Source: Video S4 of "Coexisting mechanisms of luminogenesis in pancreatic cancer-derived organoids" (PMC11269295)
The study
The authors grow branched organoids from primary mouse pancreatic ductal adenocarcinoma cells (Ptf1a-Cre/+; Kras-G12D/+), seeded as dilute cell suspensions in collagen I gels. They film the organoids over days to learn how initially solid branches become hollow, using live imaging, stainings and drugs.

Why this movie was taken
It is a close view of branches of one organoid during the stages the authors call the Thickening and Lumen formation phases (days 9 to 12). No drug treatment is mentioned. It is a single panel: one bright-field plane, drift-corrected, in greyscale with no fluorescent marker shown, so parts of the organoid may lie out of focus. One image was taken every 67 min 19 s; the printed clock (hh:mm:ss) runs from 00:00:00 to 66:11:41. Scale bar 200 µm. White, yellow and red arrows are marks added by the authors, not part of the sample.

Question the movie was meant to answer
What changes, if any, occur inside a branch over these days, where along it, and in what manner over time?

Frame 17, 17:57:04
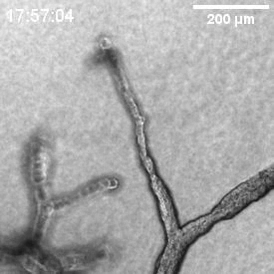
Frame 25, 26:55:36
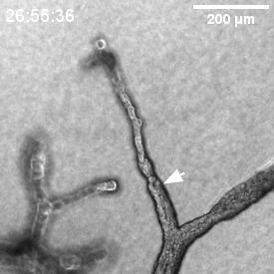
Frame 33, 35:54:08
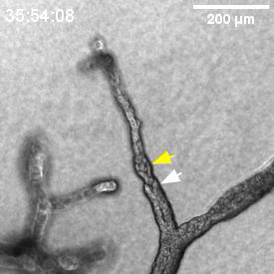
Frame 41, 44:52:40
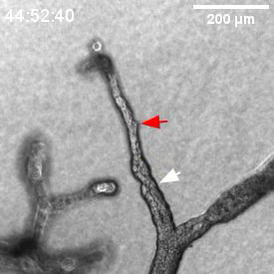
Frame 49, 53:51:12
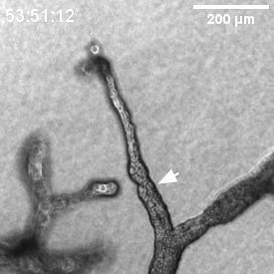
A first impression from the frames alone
Brief dark profiles are lost at three sites in tipward order. Seen: the bulb's dark-centred profiles vanish at 41.5 h, the side bulge darkens briefly at about 44 h, and the next stretch tipward changes at 46-47 h. The authors' red arrows mark the same three sites in this order. By eye the sites are about 110 and 70 µm apart and each interval is about 2.2 h, giving an apparent speed of tens of µm per hour. Inference: these may be one travelling event rather than three independent collapses, either a fluid bolus pushed along a hidden axial seam or a contraction moving tipward. The notes call it a repeated pattern but do not test for propagation. Three events at 67 min sampling could fall in order by chance.

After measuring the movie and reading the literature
Fluid pulse moves along branch: already reported
In the one branch filmed, three spots change one after another towards the tip, as the authors already report for a pulse of fluid, but only two of the three steps are clear by measurement and an unmarked flicker near the tip came earlier, out of order.

What could not be tested comes first. This is one branch, in one bright-field plane, at 67-minute intervals. There is no fluid tracer, no myosin signal and no second branch for testing event order. Cause is therefore inferred.

The slender arm is a thin, initially solid branch joined to a wider shaft. The first reader saw three places along it change in tipward order and suggested one travelling event.

The changes are real but unequal: two of the three marked steps pass my threshold. The bulb opens at frames 29-30 and keeps its dark interior for about nine hours, so it is not brief. At frame 38 its contents rearrange within one frame, while its outer width barely drops (48 to 46 µm). At frame 40 the side bulge darkens by about 20 robust standard deviations and widens by 4 µm, then recovers partly; a stricter reversal test did not single it out. At frame 42 the next stretch dips faintly, visible by eye but below threshold. The sites are 108 and 73 µm apart with lags of two frames, roughly 48 and 33 µm/h. Four of four control regions are quiet at these frames, which argues against a focus or splicing artefact.

One event speaks against a single wave. At frame 33 the distal stretch changed and reverted in the next frame, while the bulb was still dark and the bulge showed no clear change. A blind scan also found it. It is stronger than the marked distal event at frame 42, though no widening was measured. A dip at frame 54 is weak. Repeated short pulses would explain this; so would independent local changes. Three events fall in order by chance one time in six.

The best explanation is fluid moving intermittently along the central seam from the basal cavity. A contraction fits less well, because the bulge widens as it darkens and no narrowing travels.

This is what the source paper says. The Video S4 legend calls the yellow arrow the position of the fluid 'pulse' and the red arrow a deflating microlumen. Figure 2H shows this same branch at 40:23, 43:45 and 45:59, captioned as propagation of fluid along a fault line. The arrows the reader cited are the authors' annotation of that claim. The supplement text adds nothing on this branch.

Three other movies gave no travelling sequence, in a weak test. Related work covers chains of fluid-exchanging microlumens in theory and cyclic filling of a sac in fish.

The finding is already reported. What remains is a caveat from one event in one branch: the pulses may be repeated and not strictly ordered.

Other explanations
1. Independent local openings and closings that fall in order, about 20%. For: three ordered events have a 1 in 6 chance under random order (1 in 3 for either direction); the authors chose the sites; frame 33 breaks the order. Against: after 9 h of a stable bulb the marked events fall at 38, 40 and 42.
2. A contraction travelling tipward, about 5%. For: the bulb changes abruptly. Against: no travelling outer narrowing; the bulge widens as it darkens; bulb width falls only 2 um. Not tested with myosin.
3. Cells or debris moving or dividing inside, or local tilt through the one focal plane, about 5%. For: one bright-field plane, distal arm partly out of focus, and no clear widening at frame 33. Against: neighbouring structures are steady at the same frames.
4. Global drift, exposure or splicing: not supported, since 4 of 4 control regions are quiet at frames 30, 33, 38, 40, 42 and 54.

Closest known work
Nearest: PMC11269295 (source, opened at passages): same event, same branch, same explanation. Left over: the measured timings and distances, and the unmarked frame-33 flicker.
PMC9445099 (same organoid system, opened at passages): fault lines where microlumens nucleate, swell and fuse; no travelling pulse in the passages read.
PMC8445475 (theory, opened at passages): a one-dimensional chain of microlumens exchanging fluid, with collapse and merging; a model, no organoid.
PMC6008045 (zebrafish endolymphatic sac, opened at passages): repeated slow inflation and rapid deflation, mean period 1.6 h; one sac, not a pulse along a branch.
PMC12238380 (lumen fusion in organoids, opened at passages): nucleation and fusion; no travelling pulse in the passages read.
PMC10656516 (not opened, abstract only): osmotic stress makes hydraulic microlumens in adhered vesicles.

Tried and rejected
First kymograph lost the axis after about frame 42 and was discarded. Decorrelation peaks at frames 5-12 coincide with a blurred arm coming into focus and unstable wall tracking, so were not used. First cross-movie scan returned no output and was replaced. A junction candidate at frame 42 (171,238), simultaneous with the distal step, scored 0.17, but its flanking frames correlate only 0.77 and nothing distinct is seen by eye: rejected. The frame-14 candidate at the lower-left edge lies in the blurred core and was not pursued. The reversible-excursion test did not pick out the bulge at frame 40, which is reported as evidence against full reversal.

